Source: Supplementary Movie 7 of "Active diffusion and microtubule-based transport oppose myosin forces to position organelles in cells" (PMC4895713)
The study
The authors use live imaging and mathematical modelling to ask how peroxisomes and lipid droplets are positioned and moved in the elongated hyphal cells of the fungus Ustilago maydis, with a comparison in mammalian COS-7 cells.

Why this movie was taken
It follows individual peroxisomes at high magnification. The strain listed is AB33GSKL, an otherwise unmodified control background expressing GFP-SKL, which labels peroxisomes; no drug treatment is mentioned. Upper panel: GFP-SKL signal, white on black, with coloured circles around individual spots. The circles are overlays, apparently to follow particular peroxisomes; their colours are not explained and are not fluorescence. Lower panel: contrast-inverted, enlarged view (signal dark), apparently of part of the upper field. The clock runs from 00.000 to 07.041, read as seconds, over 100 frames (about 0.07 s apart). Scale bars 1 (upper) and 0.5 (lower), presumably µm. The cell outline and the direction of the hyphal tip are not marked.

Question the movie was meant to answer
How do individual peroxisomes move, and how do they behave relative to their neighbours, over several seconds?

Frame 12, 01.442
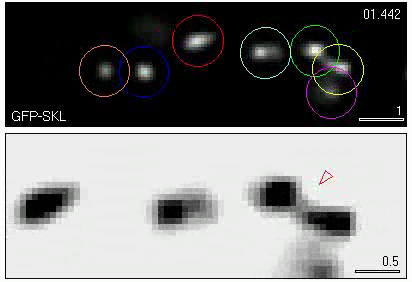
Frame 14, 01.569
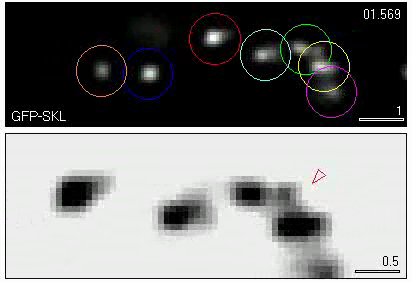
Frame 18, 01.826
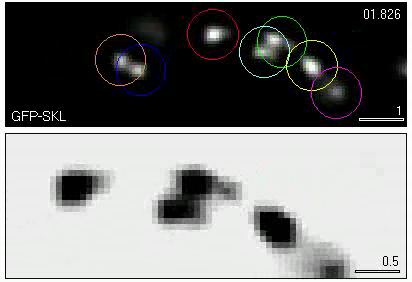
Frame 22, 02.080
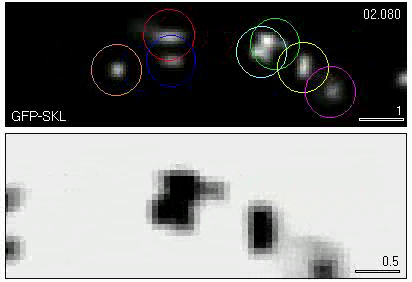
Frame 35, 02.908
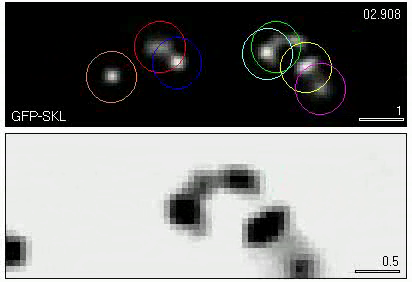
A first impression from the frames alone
Thin extensions point where a peroxisome next moves or makes contact. Seen: the leading lobe pushes out a roughly 0.7 µm extension with a denser tip at 0.87 s, withdraws it by 1.06 s, then moves that way from 1.25 s. The upper body of the leading group tapers toward the approaching runner before a faint link and a 0.25 µm jump to it (4.12-4.37 s). The runner tapers toward the group at about 5.2-5.4 s before reversing that way, and shows a faint forward streak near run start (6.28 s). Inference: a motor or endosome may pull a tubule from the peroxisome first and the body follows, or extensions may probe for carriers. Counterexample: the runner's tapered side at 1.57-1.83 s pointed away from its later reversal. The last streak could be motion blur.

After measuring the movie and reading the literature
Large peroxisome tails often precede matching moves
In this one movie, when a fungal peroxisome showed a large extension it usually moved that way next (8 of 9 times, 6 of them one peroxisome), but other movies disagree and the cause was not tested.

The tests that would show a cause cannot be run here: there is no membrane marker and no endosome or microtubule channel. What follows concerns shapes and movements only.

Peroxisomes in hyphae are usually drawn as dots. Here some change outline within a tenth of a second, and the first reader proposed that their extensions point where they go next. Of its four cases, one is confirmed, two hold in part and one is an artefact. At 0.80-1.06 s a lobe puts out an extension whose edge travels about 0.5 µm and returns. At 4.2 s a faint taper faces the arriving runner, without any link before contact. The runner's own taper at 5.2-5.4 s points correctly but is smaller than one pixel. The streak at 6.28 s is an out-of-focus blob that was already there.

I then scored all episodes in four peroxisomes. Large extensions, above 0.17 µm, preceded movement the same way in 8 of 9 episodes (shift p=0.025), 6 of 7 of them in the green-circled peroxisome. This is fragile. Only 4 of 18 related settings pass p<0.05, smaller extensions give 10 of 14 (p=0.19), and six of the nine episodes touch neighbours. An earlier count of mine missed the clearest case and has been replaced. In Movie 4 the untreated panel agrees over two frames (16 of 19) but not over four or at a larger threshold; Movie 5 goes the other way (3 of 11, 0 of 5).

The order of events matters more than the forecast. In 4 of 5 large episodes with a measurable past, all in the green peroxisome, the body had just moved away from its extension. The clearest runs at 4.63-5.01 s: a bead trails 0.44-0.46 µm behind for seven frames, then the body is at the bead's place two frames later. Signal between them exceeds two-blob overlap (34-50 against 19-31). This looks more like a tail and a return than a probe sent ahead, but brightness shifting within one body, or a small attached peroxisome, could look alike. Extensions are no shorter under CCCP, though they fluctuate less.

The paper already reports transient connections in this movie, in one sentence, and the figures opened (1, 4, 5, 6) show no extension analysis. The nearest opened paper describes retractile protrusions that contact neighbours in human cells with an engineered motor adaptor. What remains new is a short wild-type fungal example and a weak, one-peroxisome hint about direction. Imaging a peroxisomal membrane marker with Rab5a, scored blind over many cells, would decide between pulling, recoil and chance.

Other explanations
(a) Motor or endosome pulls a tubule first, body follows: about 15%. For: f2-3, f7-8 and f54-56 lead the motion; the runner's tilt is in the right direction. Against: 4 of 5 large episodes trail earlier motion; the first extension withdrew before the body moved; the runner, the clearest transport case, has no extension above the 0.17 µm threshold. Untested: no endosome channel.

(b) Separate small peroxisome beside a larger one: about 20%. For: an unmarked dot leaves the group at f88-100, so not every body is circled. Against: fixed spacing over 7 frames and neck excess. Dot flux 269-548 does not match the satellite's 148-176, so identity is unproven.

(c) Chance, threshold choice and neighbour overlap: about 15% for the forecast. For: 4 of 18 settings pass, one peroxisome dominates, Movie 5 is opposite.

(d) Blur or focus: settles the 6.28 s streak; unlikely for 0.87 s, where the body is nearly still and the extension bends.

(e) Contact-seeking probes: cannot be separated from crowding.

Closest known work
PMC5888202 (opened, passages; nearest): peroxisome-targeted MIRO1 in PEX5-deficient human fibroblasts makes protrusions along microtubules that sometimes touch other peroxisomes and can quickly retract, with "elastic properties that are largely unexplored". Same: retractile, contacting extensions. Differs: engineered adaptor, diseased human cells, long protrusions. What is left as new: 0.5-0.7 µm retractile shapes in untreated hyphae within 0.3 s, and a possible link between a large tail and the next move, in one peroxisome.
PMC4895713 (source, opened): reports the transient connections only.
PMC5176036 (opened, passages): peroxisomes dragged by early endosomes; no extension in the passages read.
PMC4740372 (abstract only): plant peroxules extend and retract under low ROS stress.
PMC9882315 (abstract only): hitchhiking in Aspergillus; no extension claim.

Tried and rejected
First episode count (8 of 12, p=0.39) is withdrawn as decisive: it required a past window, so it left out the clearest case (f2-3), and it included the blue spot, whose large vectors come from neighbours. The corrected count is in checks and goes the other way for large extensions, which changed my verdict from "not supported" to "cannot tell". Even so the >0.17 µm measure does not register the 4.2 s taper (only f56 reaches 2 px).
Frame-level tests by lag were mixed: green alone at 6 frames 0.33 against -0.09±0.14 (in favour); red no effect beyond lag 1; blue/magenta none.
Older frame-level values elsewhere: DMSO 0.04, benomyl -0.15, benomyl/latrunculin 0.03, Movie 5 -0.11.
Synthetic control: a signal in 25% of blocks gives 0.24, null SD 0.05; it was injected after, not through, the shape measurement, so it tests the statistic and not the segmentation.
Left-edge tracking in a check was spoiled by a neighbour and redone in a check. Satellite and later dot not matched by flux. Orange ring not separable from red.

